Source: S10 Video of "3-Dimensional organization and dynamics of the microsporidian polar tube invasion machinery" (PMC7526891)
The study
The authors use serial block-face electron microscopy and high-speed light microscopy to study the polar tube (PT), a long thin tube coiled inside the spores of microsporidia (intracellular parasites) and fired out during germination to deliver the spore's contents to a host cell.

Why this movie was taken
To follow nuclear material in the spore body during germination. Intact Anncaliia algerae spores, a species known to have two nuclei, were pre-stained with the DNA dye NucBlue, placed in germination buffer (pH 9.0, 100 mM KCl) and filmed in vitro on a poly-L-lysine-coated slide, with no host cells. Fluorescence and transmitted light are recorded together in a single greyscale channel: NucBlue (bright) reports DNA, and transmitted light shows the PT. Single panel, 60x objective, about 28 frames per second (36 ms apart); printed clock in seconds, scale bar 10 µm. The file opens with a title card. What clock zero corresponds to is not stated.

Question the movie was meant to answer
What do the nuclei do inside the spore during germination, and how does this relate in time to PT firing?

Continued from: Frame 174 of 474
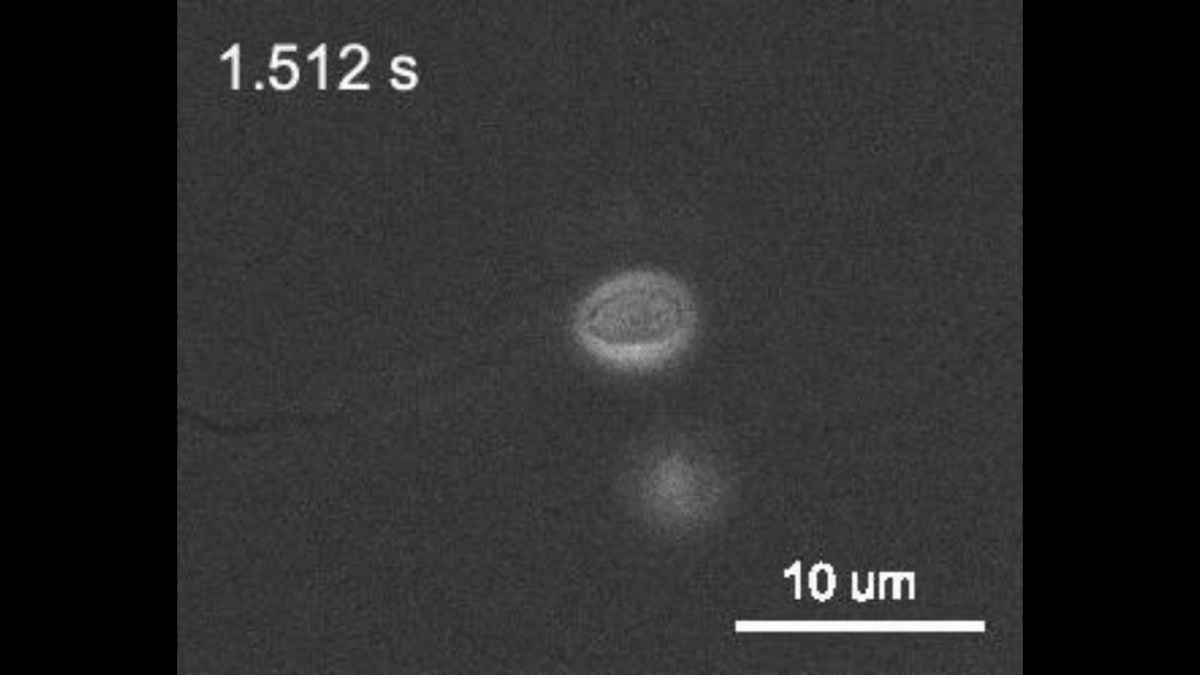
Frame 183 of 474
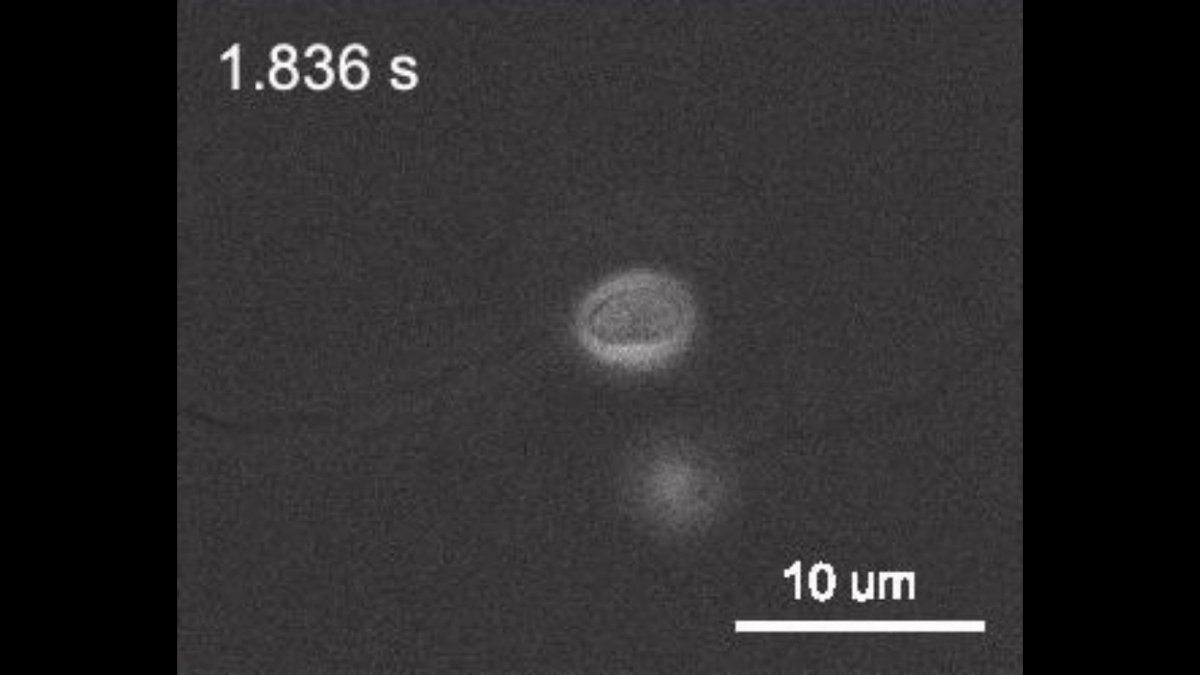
The spore stays in its emptied state: no distinct NucBlue mass reappears inside it between 1.512 and 1.836 s. A nucleus that had only tilted briefly out of focus might have come back into view, so its continued absence strengthens the conclusion that the DNA has left. The diffuse signal that remains mostly follows the coat and probably reflects transmitted light or background staining, not a nucleus.

The inner boundary at the anterior end keeps its position to within about 0.1 µm, and the coat keeps its shape, as expected of a rigid chitin-containing wall. Whatever now fills the spore, whether an enlarged vacuole or fluid, is holding a steady volume.

A weak glow still lines the first 12 µm or so of the polar tube, about half to two-thirds as bright as at its peak over much of this stretch, with the tube faintly visible again as a darker core within it. Some stained cargo may linger there, though weak scattering from a slightly defocused tube cannot be excluded at this level. The most distant visible stretch fades while holding nearly the same course, so neither further extension nor the arrival of nuclei at the tip can be judged.

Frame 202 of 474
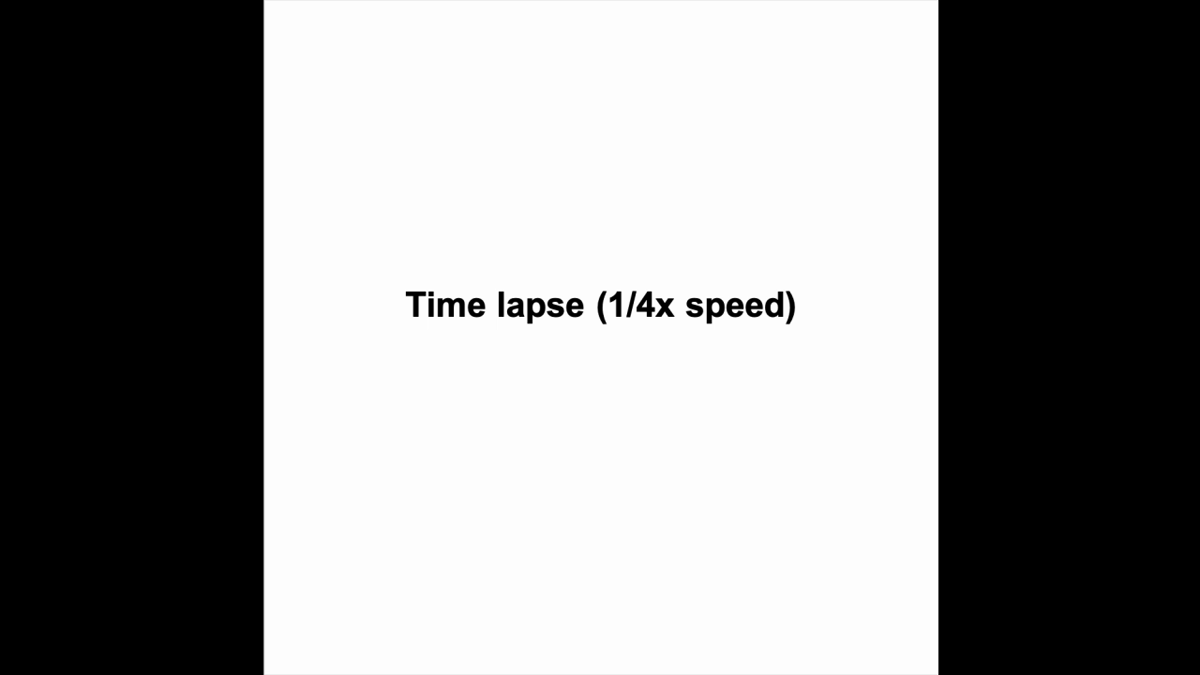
The spore's biology does not advance here. This card only announces a quarter-speed sequence, so the last observed state remains a fired, uncollapsed spore with no distinct NucBlue mass inside at 1.836 s. The coming sequence is probably a replay of the same germination. If so, it is not an independent second spore, and agreement with the first pass would not count as replication. Speeds must still come from the printed clock, because the slower playback would make tube firing and nuclear movement look four times gentler than they are.

Slowing the playback does not add time points if the original sampling remains 36 ms, but it makes the order easier to check. The points worth testing are whether the paired nuclei separate only as the tube emerges, whether they regroup before moving forward, and whether their DNA drains from the rear at the anterior exit as the faint NucBlue streak spreads along the tube.

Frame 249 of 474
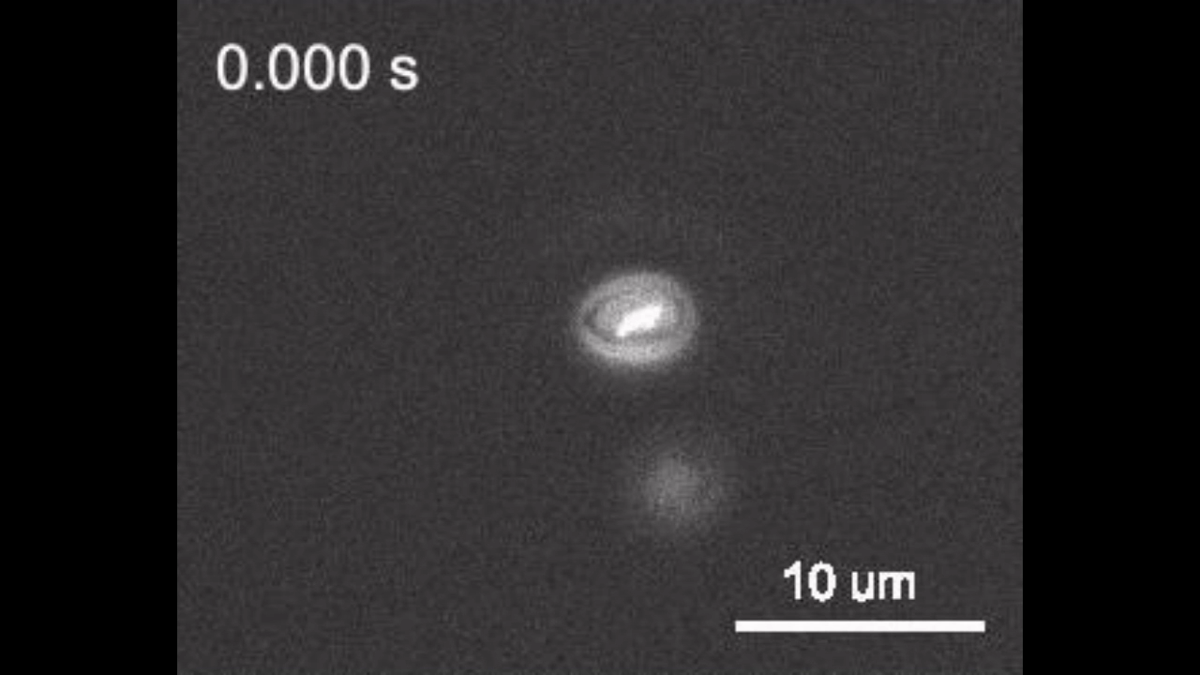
The sequence returns to the same spore before firing, so this is a replay of one germination and not a second example. The clock reads 0.000 s again, the same defocused neighbour lies beside the spore, and the NucBlue bar has the same slant and roughly 2 µm length. The reappearance of DNA and the loss of the tube are therefore a reset, not a recovery by the spore.

The spore is closed, with no polar tube outside its coat and both nuclei probably still packed together as a diplokaryon. The front of the DNA bar lies about 1.5 µm inside the coat's outer edge at the end where the tube will exit. After firing, the front of the DNA was held only about 0.8 to 0.9 µm inside that edge, so the central starting position supports a real forward displacement before the DNA drained away, although rotation could contribute. The layered contents around the nuclei still look undisturbed, but a single frame cannot show whether pressure is already building.

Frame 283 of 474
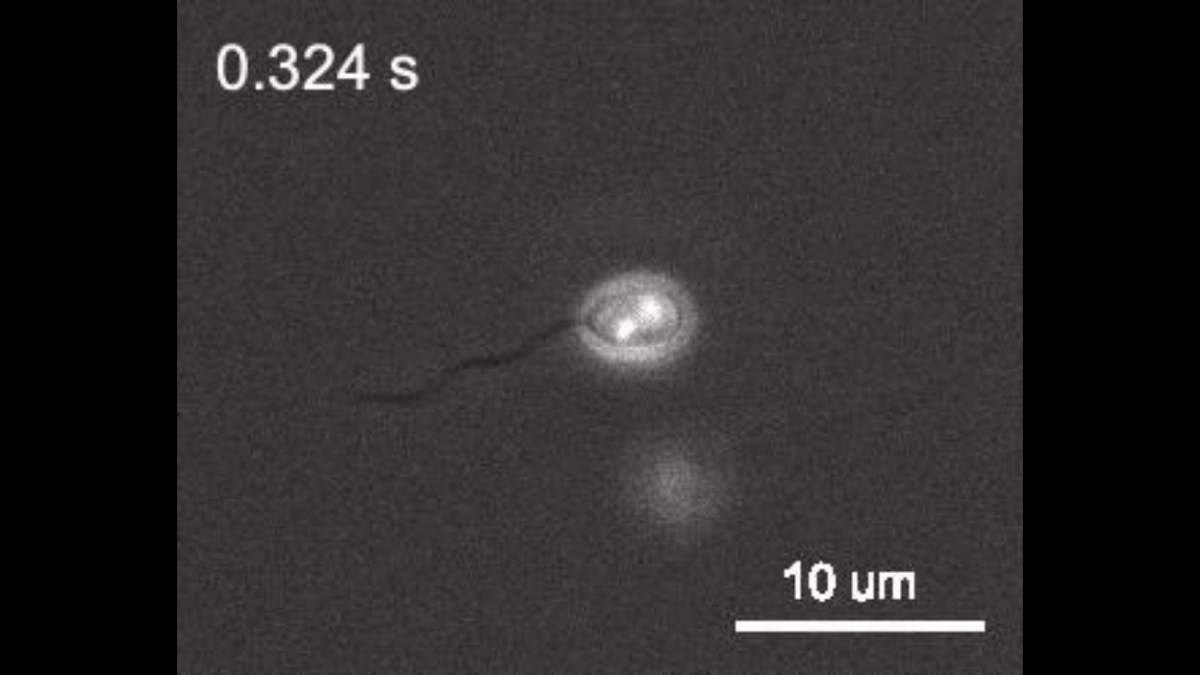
The replay shows the same order of events: the spore fires its polar tube first, and the paired nuclei rearrange as it emerges, before any DNA leaves. The NucBlue bar holds its place and slant through 0.144 s, with no tube outside. By 0.216 s the tube spans about 4 µm and the bar has pinched in two; by 0.324 s the tube reaches about 10 µm and the DNA forms two spots. No nuclear shift before firing is visible at this sampling. Bends persist near the spore as length is added beyond them, again fitting eversion at the tip.

The two spots, about 1.2 µm apart, lie within the bar's original footprint, so the nuclei probably round up or loosen their contact as the uncoiling tube disturbs the packed contents, without travelling far apart. The rear spot is dimmer and more diffuse, so tilting out of focus also remains possible.

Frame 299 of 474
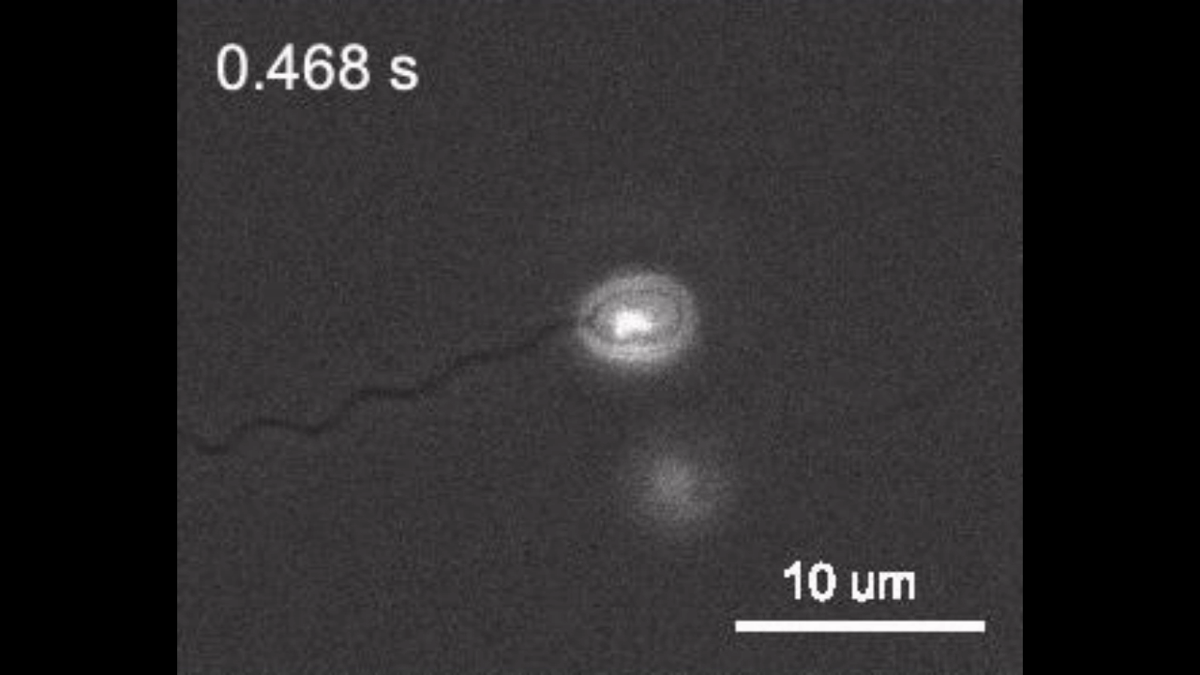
The paired nuclei regroup while the polar tube is still extending, before any visible DNA leaves the spore. The replay separates a slow phase from a fast one. From 0.324 to 0.432 s the two NucBlue spots stay near their positions as the gap between them fills, giving a slanted bar. Then, in one 36 ms step, the rear end of the bar is lost and a compact mass appears around the front spot.

The front edge of the DNA barely advances, so the rear nucleus has probably caught up with its partner, and the pair has not yet moved toward the exit. Loss of coiled tube may free space for this repacking, with flow or a swelling vacuole supplying the push; rotation could also overlap the nuclei.

Meanwhile the tube lengthens from about 9 to 17 µm by 0.432 s without evident slowing, suggesting that eversion is still being driven strongly. Its tip then reaches the field edge.

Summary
An *Anncaliia algerae* spore stores a coiled polar tube and its infectious cargo inside a rigid coat. Germination is thought to build pressure that everts the tube, which then carries the cargo out. One spore is followed here, and the quarter-speed sequence replays the same event.

Until 0.180 s the spore is closed, with NucBlue marking one central bar, probably the paired nuclei. The tube first shows at 0.216 s, already about 4 µm long, and reaches about 17 µm by 0.432 s, averaging roughly 60 µm/s. The DNA bar pinches as the tube emerges, forms two spots by 0.324 s and regroups by 0.468 s. The mass jumps toward the anterior exit by 0.540 s, where its front is held while it narrows to an arrowhead and starts to lose signal. From 0.648 to 0.684 s faint NucBlue light appears along the tube, beginning at the coat; it extends about 7 µm by 0.720 s, 10 µm by 0.900 s and 12 µm by 1.15 s. Meanwhile the DNA in the spore shrinks from the rear and fades out at about 1.3 s. A rounded area, possibly an expanding vacuole, fills the space behind while the coat keeps its outline.

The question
The movie answers this largely for nuclear behaviour inside the spore. The nuclei rearrange once the tube fires, regroup, move forward, are reshaped at the exit and drain into the tube. No shift is visible before firing at 36 ms sampling (frames 130–139; replay 249–283). Regrouping overlaps tube extension (143, 299), the forward jump follows (146), and DNA entry probably begins during the reshaping (149–151), about 0.45 to 0.5 s after the tube emerged and once at least 17 µm of tube was out. DNA loss runs on through about frame 167. The title's "prior to translocation" is therefore supported, with the movement coming after firing starts.

Passage into the tube is supported by light gained along its path as the spore's DNA signal falls. A tube that only went out of focus would lose its dark line without adding light. The streak is faint and blurred, so individual nuclei are not resolved, and it is not clearly detected beyond about 13 µm. The tube's tip leaves the field, so neither the end of firing nor delivery at the tip can be timed. One spore gives no measure of variability, and rotation or focus changes remain possible.

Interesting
1. The paired nuclei seem to separate into spots about 1.2 µm apart and regroup within roughly 0.25 s, without outgrowing the bar's original footprint. Their contact may be loose enough to yield as the tube uncoils. Confidence is low to moderate, since tilt could mimic this. Fast two-plane imaging with DNA and nuclear-envelope labels would test it.

2. The front of the DNA stands still near the exit while the mass shrinks from the rear over several tenths of a second, and light spreads down the tube. The tube entrance may act as a bottleneck that stretches nuclei into threads. Confidence is moderate to high for gradual entry and lower for the cause. Imaging many spores while labelling the tube wall and DNA separately, and varying medium viscosity, could show whether entry limits transit.

3. The spore keeps its shape after losing its DNA signal, while a rounded area fills it. Vacuole expansion or water entry may replace the expelled volume. Confidence is high that the coat does not visibly collapse, low for the vacuole. A vacuolar membrane marker, with raised external osmolarity or aquaporin inhibition, would help separate these explanations.

